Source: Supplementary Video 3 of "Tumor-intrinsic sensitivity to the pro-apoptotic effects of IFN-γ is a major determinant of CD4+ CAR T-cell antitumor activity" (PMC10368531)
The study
The authors give anti-CD19 CD4+ CAR T cells (CAR4 T cells) to mice carrying B-cell tumors and use two-photon intravital imaging to examine how these T cells act on tumor cells.

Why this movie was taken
It shows the IFN-γ−/− CAR4 T-cell condition in a wild-type host; other movies show wild-type or perforin-deficient CAR4 T cells. A sublethally irradiated C57BL/6 mouse received pro-B tumor cells, then GFP-expressing IFN-γ−/− CAR4 T cells 6 days later; bone marrow was imaged 3 days after that. Tumor cells carry a FRET-based caspase 3 reporter (CFP and YFP joined by a DEVD peptide). Green: CAR4 T cells. White: live tumor cells. Blue: apoptotic tumor cells (FRET loss). Circles are the authors' annotations: white for a tumor cell death scored as following T-cell contact, red for one without apparent contact. Single panel, maximum projection of a 30–40 µm volume, 60 s intervals. The clock appears to be h:min and reads 00:00 to 00:59; the caption gives 1 h 6 min. Scale bar 30 µm.

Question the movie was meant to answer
When CAR4 T cells cannot make IFN-γ, do tumor cells become apoptotic, and where are the T cells relative to them?

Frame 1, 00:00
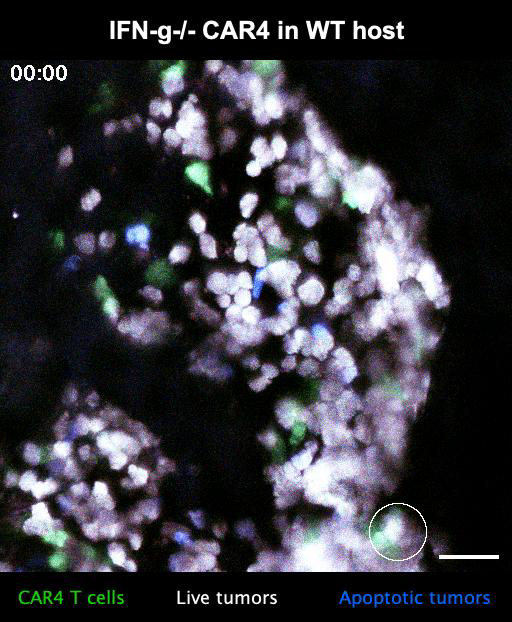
Pro-B tumor cells have colonised this bone marrow, packing into dense nests with looser groups between them, and anti-CD19 CAR4 T cells have had three days to infiltrate. The CAR binds CD19 directly, so these CD4+ T cells can recognise tumor cells without MHC class II. In general, CD4+ T cells can kill by contact, through perforin and granzymes or death ligands, or secrete IFN-γ, which can spread to cells they never touch. These T cells cannot make IFN-γ, so the movie tests what killing remains and whether it needs contact; the wild-type host could still supply some from its own cells.

Active caspase 3 cuts the reporter's DEVD linker, so FRET loss marks tumor cells already committed to apoptosis. Most tumor cells keep FRET and are alive. The few apoptotic ones are scattered, several without an obvious T cell beside them, but their deaths began before filming, so neither cause nor earlier contact can be read; some spontaneous death is likely. T cells are far outnumbered. One is tapered, suggesting a polarised, crawling cell, and others abut tumor cells, including the circled pair at the nest edge, where the tumor cell still has FRET. Apparent contact in this projection could be overlap in depth.

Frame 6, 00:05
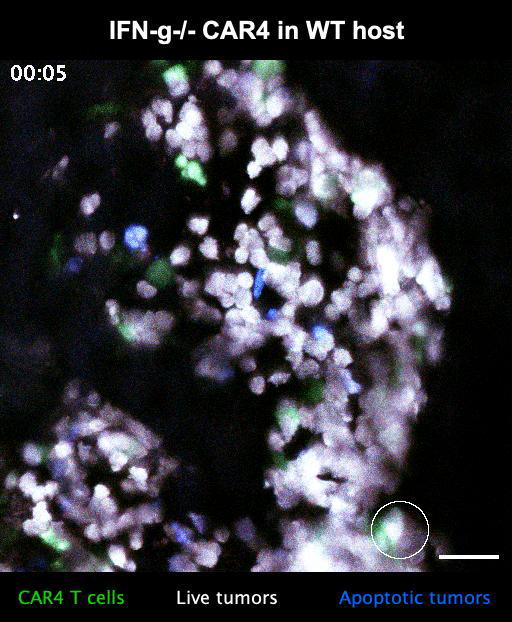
The CAR4 T cells are surveying the tumor at different speeds, and no tumor cell clearly loses FRET in these five minutes. The elongated T cell beside the small outlying cluster crawls about a cell length or two and stretches along its edge, while the tapered one stays close to its tumor group and becomes lobed, as if probing or forming new protrusions. A dimmer, rounded T cell hardly moves, and the circled one stays against its tumor cell. Staying put could mean CAR engagement has given a stop signal, but confinement would look similar.

The circled tumor cell keeps its FRET, so several minutes of apparent contact have not yet produced detectable caspase 3 activity. That is unsurprising, since a lethal hit usually takes longer to show.

The apoptotic cells are mostly those already present. A small one in the central group now stands out as a compact body, and another near the main nest looks more drawn out. Remnants being pulled by phagocytes is one guess, but phagocytes are unlabelled here.

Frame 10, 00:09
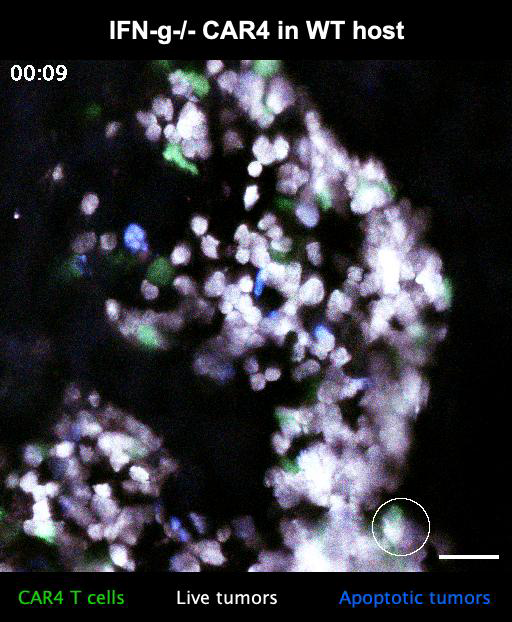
The CAR4 T cells keep patrolling without IFN-γ, and no tumor cell clearly turns apoptotic in these four minutes. The T cell at the outlying cluster crawls about 14 µm and the lobed one beside the uppermost group about 8 µm, or 2–4 µm/min. That is slow next to T cells roaming lymph nodes, which average more than 10 µm/min [PMC4865483], perhaps because repeated CAR–CD19 contacts act as a brake. The lobed T cell draws out again as it slides along its tumor group, so its lobing was probably a pause to reorient. The dim, rounded one still hardly moves.

The circled T cell shifts round its bright tumor cell rather than leaving, and by 00:09 it lies over another side of it, nearer a dimmer tumor neighbour. That suggests a mobile contact that may reach more than one target. The bright cell keeps its FRET, and the dimmer one shows at most a trace of change.

Near the outlying cells, a T cell comes to lie beside or over a small tumor cell that had already lost FRET. Its present position therefore cannot be read as the cause of that death, though an earlier contact cannot be excluded.

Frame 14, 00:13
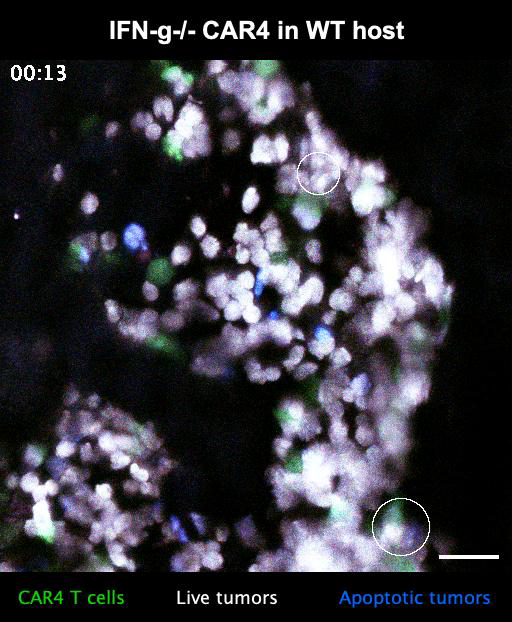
At the nest edge, a tumor cell next to the circled CAR4 T cell is activating caspase 3, the first death in this movie to follow apparent contact. FRET loss appears at 00:10 in the dimmer of the two tumor cells, strengthens by 00:12 and holds through 00:13, while the bright one keeps its FRET. GFP signal bordered the pair from the start, and the T cell had just moved round the bright cell to lie beside both. About ten minutes of T-cell proximity before FRET loss fits a contact-delivered hit, probably perforin and granzymes or a death ligand, which would not need T-cell IFN-γ. One event cannot separate these or exclude coincidence, and the cells may lie at different depths.

A second annotation marks tumor cells in the upper nest that still have FRET, with T cells gathering just beneath them around a lavender cell. The lobed T cell contracts against its tumor group, which fits renewed engagement.

The drawn-out body near the main nest now looks like a rounder cell with partial FRET loss, weakening the idea of a pulled remnant.

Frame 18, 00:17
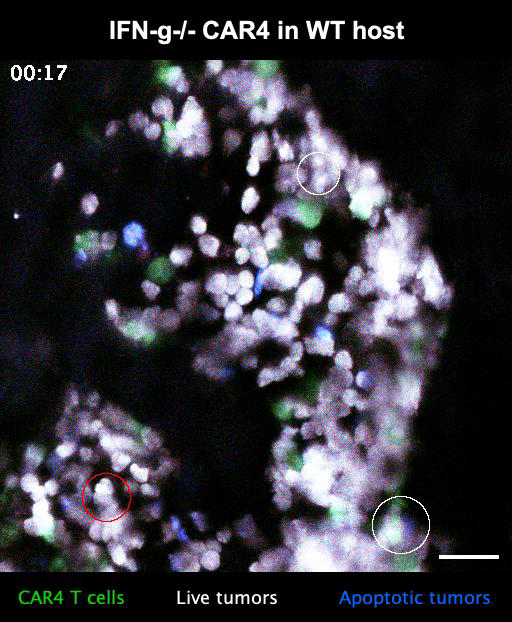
Caspase 3 stays active in the tumor cell at the circled nest edge: its FRET loss has lasted about seven minutes, too long for flicker, and its strength and extent hold roughly steady, with no sign yet of breaking into fragments. The CAR4 T cell now overlaps the bright live neighbour, so it may be engaging a second target while the first one dies.

The partly FRET-negative cell beside the main nest becomes a compact, round body by 00:16, probably through shrinkage or separation from an overlapping live cell. No T cell clearly touches it.

Beneath the upper annotation, a T cell rounds up as the lavender tumor cell shifts aside and elongates, so the pair is rearranging. The tumor cells marked above still have FRET. The T cell at the curved group turns back and crawls about 7 µm along it.

In the separate lower nest, a red annotation now marks a death scored as contact-free, but the cells there still have FRET. If one dies, host IFN-γ, spontaneous death or an earlier contact could explain it; T-cell IFN-γ could not.

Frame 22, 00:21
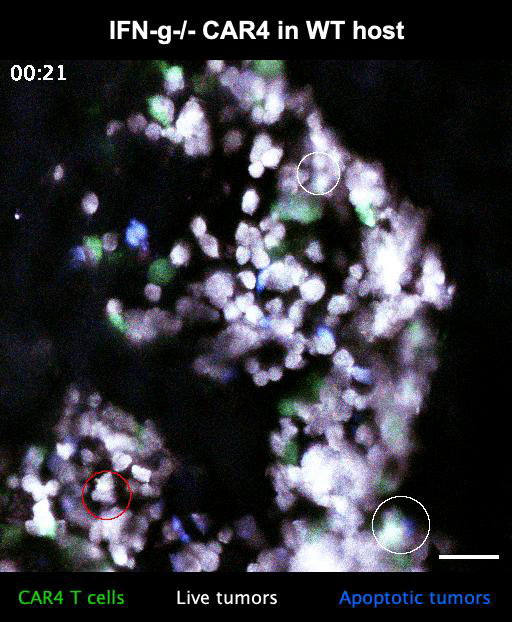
No further tumor cell commits clearly to apoptosis in these four minutes. Inside the upper annotation a faint FRET-loss tint shows at 00:20 but weakens again by 00:21, so it could be noise or shifting overlap and is not yet a death. The nearest clear CAR4 T cell lies about a cell diameter below and changes from round to broad, spreading across the lavender cell from 00:20. That could be a new contact or crawling at another depth, but it makes the lavender cell's reporter hard to read.

At the circled nest edge, FRET loss persists and the T cell stays close, so killing has not made it detach.

Elsewhere, T cells still search: one crawls about 16 µm back to the end of the curved group, and another moves about 12 µm off the uppermost group without leaving a visible death behind.

The compact apoptotic body beside the main nest stretches again from 00:18, reviving the idea that an unlabelled phagocyte or moving neighbours deform it. The cells in the red annotation keep their FRET.

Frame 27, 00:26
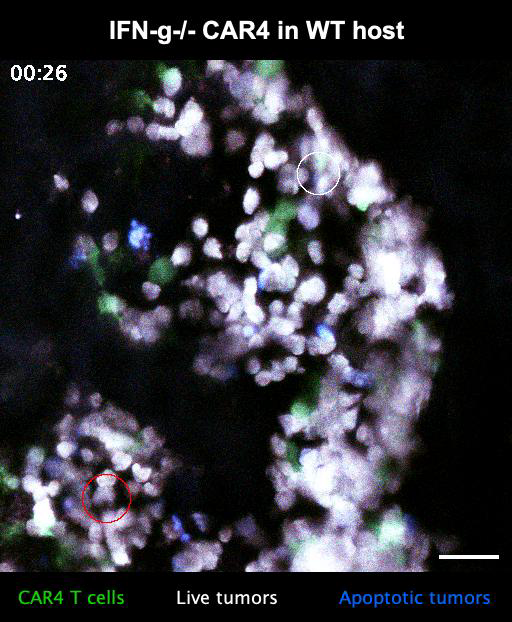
In the upper annotation, a tumor cell begins to activate caspase 3 just after a GFP-positive cell has lain against it. GFP signal appears from 00:22 at the very spot that loses FRET, slides along the tumor cell by 00:24–00:25, and a FRET-loss patch is left behind at 00:25–00:26. A partly hidden CAR4 T cell making contact is the likeliest reading. Only about three minutes separate the first GFP signal from the FRET loss, so the hit may have come earlier and deeper in the tissue.

Not every contact kills within minutes. The T cell spread across the lavender tumor cell peels away from 00:22 to 00:23, then curves and stretches about a cell length toward the group below. The lavender cell rounds up with its reporter tint largely unchanged. The contact may have been too brief or sublethal, or only overlap in depth.

Near the outlying cells, an already apoptotic cell becomes lumpier, consistent with blebbing or fragmentation, while the neighbouring T cell extends toward the curved group. At the lower nest edge, the T cell remains beside its apoptotic neighbour, whose FRET loss persists. The cells in the red annotation still have FRET.

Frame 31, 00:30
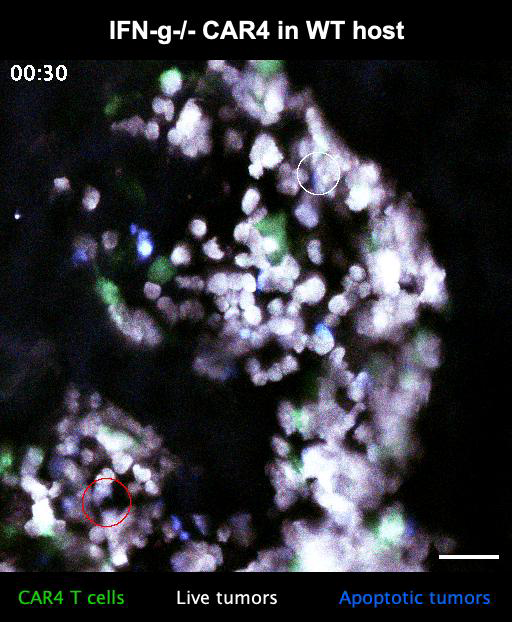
Execution of apoptosis continues in tumor cells already committed to it, while the CAR4 T cells mostly hold or re-form contacts. The lumpy FRET-negative cell near the outlying group resolves from 00:28 to 00:30 into a bright compact body with small separate pieces, supporting fragmentation into apoptotic bodies.

In the upper annotation, the FRET-loss patch persists as a narrow streak while the faint GFP signal beside it fades after 00:27. Sustained caspase 3 activity is now more convincing, and a T cell may have moved off or changed depth after delivering a signal.

The T cell that left the lavender tumor cell broadens against the central group and partly surrounds a bright tumor cell, which keeps its FRET. Another retracts its long trailing process and gathers at the end of the curved group, as a crawling cell does when its rear catches up.

In the red annotation, one tumor cell takes on a faint lavender tint by 00:29–00:30, too weak to call death. No GFP-bright T cell visibly touches it.

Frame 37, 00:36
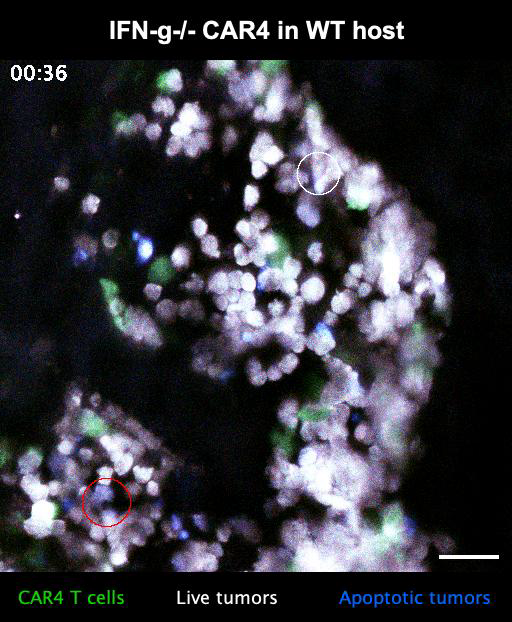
Caspase 3 activity is probably rising in the tumor cell inside the red annotation. Its faint lavender tint deepens gradually, and by 00:36 it stands out from neighbours that keep FRET. No GFP-bright T cell visibly touches it, and the nearest in that nest rounds up several cell diameters away. Host IFN-γ or spontaneous apoptosis could explain this, as could contact before filming. In the upper annotation, the narrow FRET-loss streak persists.

Meanwhile, the CAR4 T cells keep engaging tumor cells without immediate killing. The one against the central group still borders its bright, FRET-positive target after six minutes, though its visible area shrinks. Another spreads along the curved group, and a GFP-bright cell appears against live cells near the upper annotation at 00:35, probably from another depth.

Between the central group and main nest, tumor cells stretch into a strand that broadens by 00:36, perhaps pulled by moving stromal or immune cells. A dim FRET-negative body appears beside it from about 00:32; it may have been uncovered rather than newly killed.

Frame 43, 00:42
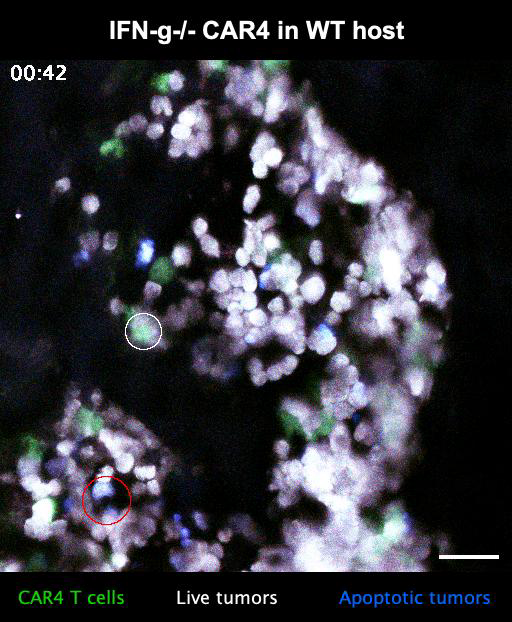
Caspase 3 is now clearly active in the tumor cell inside the red annotation. Its FRET loss strengthens through 00:42 from a tint that began about 12 minutes earlier, and no GFP-bright T cell visibly touches it. This death did not require IFN-γ from the CAR4 T cells, but the movie cannot tell host IFN-γ from spontaneous apoptosis or an earlier hit.

A new annotation marks the end of the curved group, where a CAR4 T cell contracts from a long, stretched shape and gathers over tumor cells by 00:41–00:42. The tumor cells there show no clear FRET loss, so this is probably contact before a death. Another T cell leaves the uppermost group, crawling about 12 µm without a visible kill.

The stretched strand resolves into rounded tumor cells. The partly FRET-negative cell at its edge, which the strand had covered, shows again from 00:38, so this is an older death rather than a new one. At the main nest's inner edge, a GFP-positive cell comes to lie beside a round, live tumor cell by 00:42, probably surfacing from another depth. Below the main nests, an apoptotic cell separates into a string of small pieces, consistent with apoptotic bodies dispersing.

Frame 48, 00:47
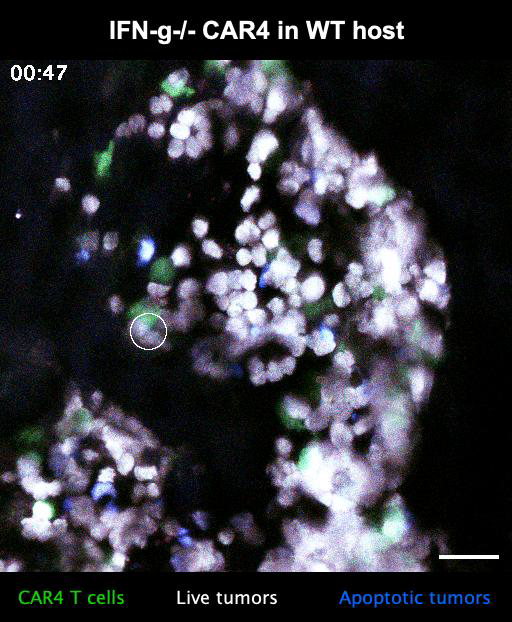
The CAR4 T cell at the end of the curved group shifts its contact rather than delivering a visible kill. It covers the annotated tumor cells until about 00:45, then draws back less than a cell diameter toward the middle of the group, uncovering a tumor cell that still has FRET by 00:47 and keeping hold of its rim. If the annotation anticipates a death, the signal may already have been delivered, since caspase 3 activity lags behind a lethal hit.

In the lower nest, the tumor cell scored as dying without contact stays FRET-negative after its annotation disappears, and no T cell visibly joins it, so its apoptosis looks sustained.

Surveillance continues elsewhere: the T cell that left the uppermost group elongates and crawls about 8 µm, another spreads around a live tumor cell at the top, and a dim one appears between the central group and main nest from about 00:44, probably from another depth. At the main nest's inner edge, a GFP-positive cell abuts a round live tumor cell until about 00:45, then moves past it by about a cell diameter.

A small FRET-negative body low in the central group dims beneath a live neighbour by 00:47. Its path leads back to the compact apoptotic body seen in this group in the first minutes, so it is probably an old death being displaced, by crawling neighbours or an unlabelled phagocyte.

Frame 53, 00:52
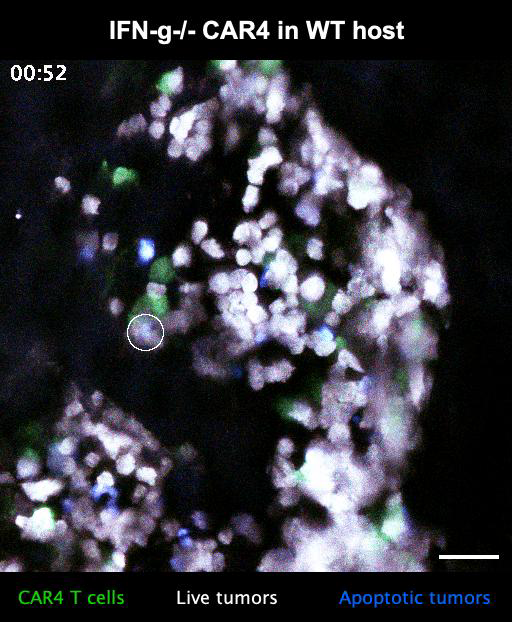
Caspase 3 is probably switching on in the annotated tumor cell at the end of the curved group. A FRET-loss tint emerges around 00:48–00:49 and persists through 00:52, though much of the cell's signal stays pale. The CAR4 T cell that covered this spot from about 00:40 to 00:45 still borders it, so the sequence of contact, partial withdrawal and then caspase activity fits a signal delivered several minutes earlier. It supports contact-dependent killing without T-cell IFN-γ, but cannot distinguish perforin and granzymes from death ligands, or exclude host IFN-γ.

The T cell migrating from the uppermost group extends two protrusions by 00:50, then gathers into one and rounds up by 00:52, with a thin remnant of the other beside it. It seems to be choosing a new direction, as crawling T cells do when competing fronts resolve.

A small GFP-positive profile lies steadily from about 00:49 between the top of the strand and a tumor cell with a cap of FRET loss. That cap has been there since filming began, so this visit did not start it.

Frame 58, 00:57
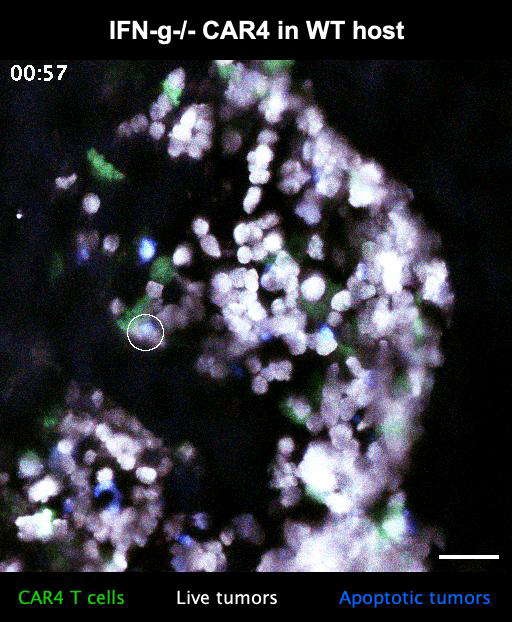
A tumor cell at the main nest's inner edge is probably starting to die, without having been annotated. It was one of a small loose cluster, round and FRET-positive at 00:50; it deforms at 00:51–00:52, and FRET loss then appears at about 00:54 and strengthens through 00:57. No GFP-bright T cell touches it now, but a GFP-positive cell lay against it at 00:42–00:45, about ten minutes before, so a delayed contact hit is possible and this is not clearly a contact-free death. The cell's brief deformation leaves some doubt that it is the same one.

Caspase 3 activity looks sustained in the annotated tumor cell at the end of the curved group: its FRET-loss tint has lasted about eight minutes, although pale signal remains in or over it. The CAR4 T cell stretches and slides around its outer side without leaving, which again fits contact-linked killing without T-cell IFN-γ.

The T cell from the uppermost group re-forms lobes, then elongates and moves about 7 µm toward outlying live tumor cells, on the side of its thin remnant, which was probably a retained protrusion. The older streak in the central group shrinks, consistent with condensation or partial covering. Next to the strand, the visiting T cell thins and dims while its neighbour stays partly FRET-negative.

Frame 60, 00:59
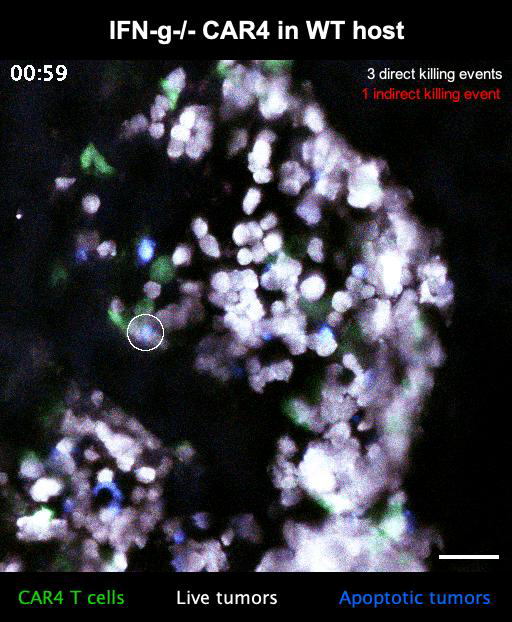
By the end of the hour, CAR4 T cells that cannot make IFN-γ are still in contact with tumor cells whose caspase 3 is active. The annotated tumor cell at the end of the curved group keeps its FRET loss. The T cell there separates into a thin outer part and a rounder part, both still at the target's edge, so it has either extended two lobes or was two overlapping cells.

The T cell near the outlying cells bends into an arch with two limbs, which fits competing protrusions during a turn. At the main nest's inner edge, the tumor cell that lost FRET a few minutes ago is now a round, evenly FRET-negative body in its old place in the cluster, while its neighbours stay live. That makes flicker unlikely and a real, unscored death probable, although an older apoptotic cell moving in during the brief rearrangement is not excluded.

The authors score three direct deaths and one indirect, matching the four annotations. Contact-linked killing therefore does not seem to need T-cell IFN-γ, and perforin is a plausible mediator. The indirect death could reflect host IFN-γ or spontaneous apoptosis, and so few events cannot establish rates.

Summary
Anti-CD19 CAR4 T cells recognise tumor CD19 directly and patrol the marrow by crawling, pausing and re-forming contacts. Without T-cell IFN-γ, they could still kill through perforin and granzymes or death ligands, while host cells could supply IFN-γ. Most tumor cells kept FRET for the hour, and several apoptotic ones predated filming. New caspase 3 activity appeared at the nest edge beside a T cell (from 00:10), then in the upper nest (from 00:25), where GFP signal had lain on the same spot at 00:22–00:24. A lower-nest tumor cell, with no GFP-bright T cell visibly touching it, shifted from about 00:29 and was clearly FRET-negative by 00:42. At the end of the curved group, a T cell covered tumor cells from about 00:40 to 00:45, and FRET loss followed from 00:48–00:49, persisting to 00:59. A fifth, unannotated tumor cell at the main nest's inner edge probably lost FRET from about 00:54. Other contacts produced no visible death. One T cell left its lavender neighbour at 00:22–00:23, and that tumor cell remained largely unchanged. Apoptotic cells condensed or fragmented.

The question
Yes, tumor cells become apoptotic when CAR4 T cells cannot make IFN-γ, so this source is not essential for every death. The movie answers partly. The authors score three direct deaths and one indirect. Contact before death is best supported at the curved group (00:40–00:59) and nest edge (00:00–00:10); in the upper nest, GFP signal came first by only about three minutes and was faint. The lower-nest death (00:29–00:47) had no visible T-cell contact. The unscored inner-edge cell had none at onset, but a GFP-positive cell had abutted it about ten minutes earlier. The companion movies are scored three direct and six indirect for wild-type CAR4 T cells, and one direct and nine indirect for perforin-deficient ones. That fits perforin serving contact killing and T-cell IFN-γ serving distant killing, but one movie per condition cannot establish rates. Overlap in depth and contacts before filming limit these assignments, and this movie alone cannot identify the killing molecule or separate host IFN-γ from spontaneous apoptosis.

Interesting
1. The lower-nest apoptotic tumor cell changes from a patch at 00:47 to a ring around a dark, rounded space at 00:59. It could be wrapped around, or partly engulfed by, an unlabelled phagocyte; fragments around a gap are also possible. Confidence is low to moderate. Label macrophages and image thinner optical sections.

2. The nest-edge T cell is still beside its apoptotic neighbour at 00:59, about 49 minutes after FRET loss began. Slow detachment could limit serial killing, although the live neighbour may be what holds it. I am fairly sure of the proximity, but not of the cause. Track synapses and T-cell calcium in three dimensions, comparing CD19-negative targets.

3. The lavender tumor cell below the upper annotation keeps an intermediate tint from 00:00 to 00:59, despite apparent T-cell contact. This could be sublethal caspase activity, unequal reporter expression or optical mixing. The stability is fairly clear; its meaning is not. Measure CFP/YFP ratios over longer periods, with a caspase-resistant reporter and an independent death marker.

